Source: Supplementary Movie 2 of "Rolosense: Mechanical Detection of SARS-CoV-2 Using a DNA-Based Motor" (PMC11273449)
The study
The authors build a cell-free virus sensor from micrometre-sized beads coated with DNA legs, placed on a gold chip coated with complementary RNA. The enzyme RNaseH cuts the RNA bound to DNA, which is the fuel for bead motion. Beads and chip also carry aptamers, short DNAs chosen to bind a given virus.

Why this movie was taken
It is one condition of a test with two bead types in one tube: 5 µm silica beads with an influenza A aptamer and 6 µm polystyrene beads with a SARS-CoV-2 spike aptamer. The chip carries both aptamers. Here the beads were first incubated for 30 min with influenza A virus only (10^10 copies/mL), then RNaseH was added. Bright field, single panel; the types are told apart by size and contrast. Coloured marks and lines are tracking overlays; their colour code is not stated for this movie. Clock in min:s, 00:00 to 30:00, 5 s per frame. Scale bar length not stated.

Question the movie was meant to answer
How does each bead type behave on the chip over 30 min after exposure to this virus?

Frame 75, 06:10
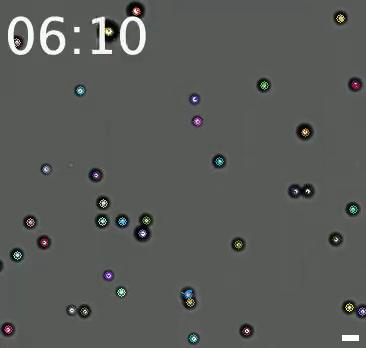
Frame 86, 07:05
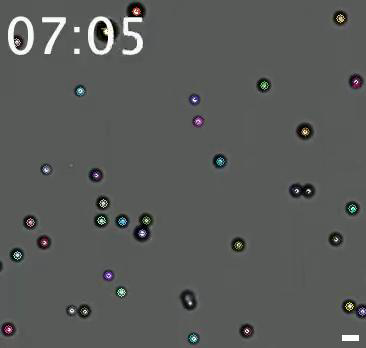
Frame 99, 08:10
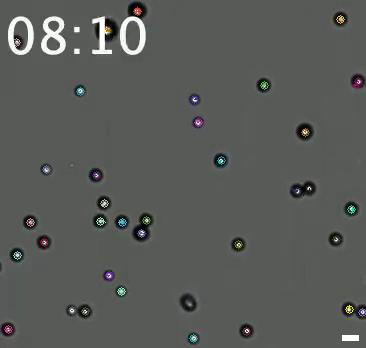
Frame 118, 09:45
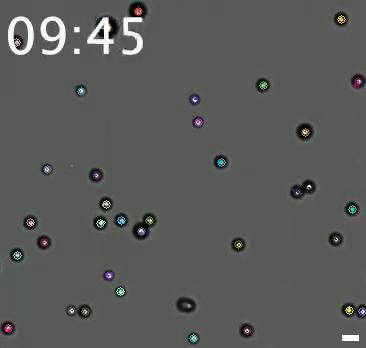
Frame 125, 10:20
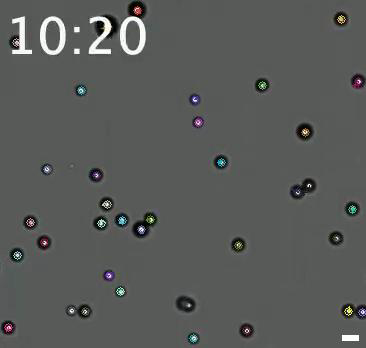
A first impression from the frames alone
One bead climbs nearly onto its partner, a lift gravity should forbid without work or strong adhesion. Seen: the pair closes from side by side to a nearly round outline around 08:30-08:40, then lengthens along a different axis. Established physics: a 6 µm polystyrene bead (density about 1.05) weighs roughly 0.05 pN in water, so lifting it one diameter costs several tens of kT, too much for a single thermal fluctuation. Inference: something held and lifted it. If the upper bead were stuck rigidly to a rolling partner, a quarter turn without slip should carry the partner about 0.8 diameter. From the contact sheets the partner's site moves only about a quarter, so simple tipping by rolling does not fit well. The bead may instead have crawled over its partner's surface through bead-bead bonds, or the pair slipped as it turned. The notes describe stacking but not this energy and geometry problem. Size and material are inferred from appearance.

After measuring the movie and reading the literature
A stuck bead pair rolls up on end
In one pair of touching DNA-coated beads, the pair appears to tip almost upright and part-way back over about eight minutes, and the lower bead moves about as a mostly rolling, stuck-together pair should.

This is one pair in one movie. Three tests that would settle the mechanism could not be run: there are no surface marks to read spin, no focal stack to read height, and no enzyme-free movie of these pairs.

Two heavy-rimmed beads, by the paper's key the 6 µm polystyrene SARS-CoV-2 motors, touch near the bottom of the field. Between 05:00 and 09:00 their outline closes from a dumbbell to a nearly round shape, then opens along a turned axis. The closing is real: centre separation falls from 9.5 to 2.4 px and returns to about 8 px while outline width stays constant. If the beads stay in contact, tilt rises from about 30° to 75°, short of upright, and settles near 42°.

The first reader is right that chance motion should not do this; the lift costs about 38 kT. But gravity is a weak opponent: the bead weighs about 0.055 pN and the paper quotes about 100 pN for the motor.

The reader set rolling aside because a quarter turn should carry the lower bead 0.8 diameter. The tilt changes by only about 45° in the event, which calls for 0.39 diameter. Measured travel along the pair axis is 3.8 px against 4.2-4.3 predicted. The early ascent carries tracking overlays; in the overlay-free part, travel is 75% of full rolling going up and 76% coming down. Direction reverses as it should. A simulated bead crawling over a fixed partner gives a slope at or below zero through the same fit, and simulated rolling is under-read. Neighbouring beads show no common drift.

Some measurements go against pure rolling. Longer descent windows give only 58-66%. Bright-spot tracking gives about half in one window and the wrong sign while the spots are merged. The slope depends on the assumed bead diameter. Slip or bead-bead rotation therefore remains possible.

The best account is a stuck pair whose lower bead mostly rolls, carrying its partner up and part-way over. That RNaseH is the engine, and what glues the beads, are untested inferences.

None of the four other movies opened shows a second such event, and another touching pair in this field does not tip; one Movie 3 pair may ride at a steady tilt. Figure 4, Figure S17 and the passages read do not mention it. The nearest opened paper describes electrically driven trimers that flip. I rate this a single new instance of known rolling. Marked beads, with and without RNaseH, would test it.

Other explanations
1) One bead crawls over a stationary partner (first reader's preference). For: part of the motion is not explained by full rolling, and the spot barely moves at f99-121. Against: predicts no axis-aligned motion of the lower bead; simulated fixed bead gives -0.9 to -0.1, observed +3.8; RNA fuel is described on the chip, not on the beads. As sole mechanism 0.05.
2) Rolling mixed with slip or bead-bead rotation, in which rolling is the smaller part. For: 58-66% in the longer descent windows, single spot window at -1.22 vs -2.22. Against: 75-76% in overlay-free legs with an under-reading fit. 0.17.
3) Defocus or a bead leaving focus without stacking. For: the upper bead blurs, height not measured. Against: width constant, same pair re-forms, lower bead moves in step. 0.04.
4) Flow drags the upper bead over. For: an attached upper bead would feel flow more, and this was not measured. Against: neighbours show no common drift (n 22 and 21) and the pair reverses. 0.03.
5) Thermal lift: about 38 kT. Below 0.01.
6) Overlay or codec artefact. For: ascent f61-83 carries overlays; the plateau after f165 looks compression-affected. Against: overlay-free f83-152 alone gives r 0.89, slope 4.1; 1 unchanged frame of 106 in the event. 0.01.

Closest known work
Nearest opened: PMC10191443 (passages), Quincke roller clusters. Same: rigid bead clusters turn out of plane, with a no-slip step of 0.7 diameter assumed. Differs: electric drive; trimers flip while dumbbells roll or orbit. Left as new: one DNA-motor dimer that tips, with rolling compared against travel.
PMC11273449 (source, passages opened): same motors, said to roll; differs: single motors and net displacement only.
Abstract openings only: PMC10339793 (flexible colloidal molecules, no motor), PMC9228586 and PMC10891099 (burnt-bridge hub motors, single hubs).
Earlier rolling DNA motors and dimers from the same laboratory are recalled from memory; the searches did not return them and they were not tested.

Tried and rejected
First fit window clipped the upper bead; redone with a larger crop. Disc fit of the Movie 3 pair too noisy, replaced by spot tracking. Upper-left bead as the rolling contact gives the wrong sign (-11.2 px/rad). Automatic pair search returned mostly single beads with overlays. Eight literature searches found no tipping DNA-motor dimer. Corrected on review: the early ascent (f61-83) is not overlay-free, so overlay-free legs were measured separately and neighbour drift was added.

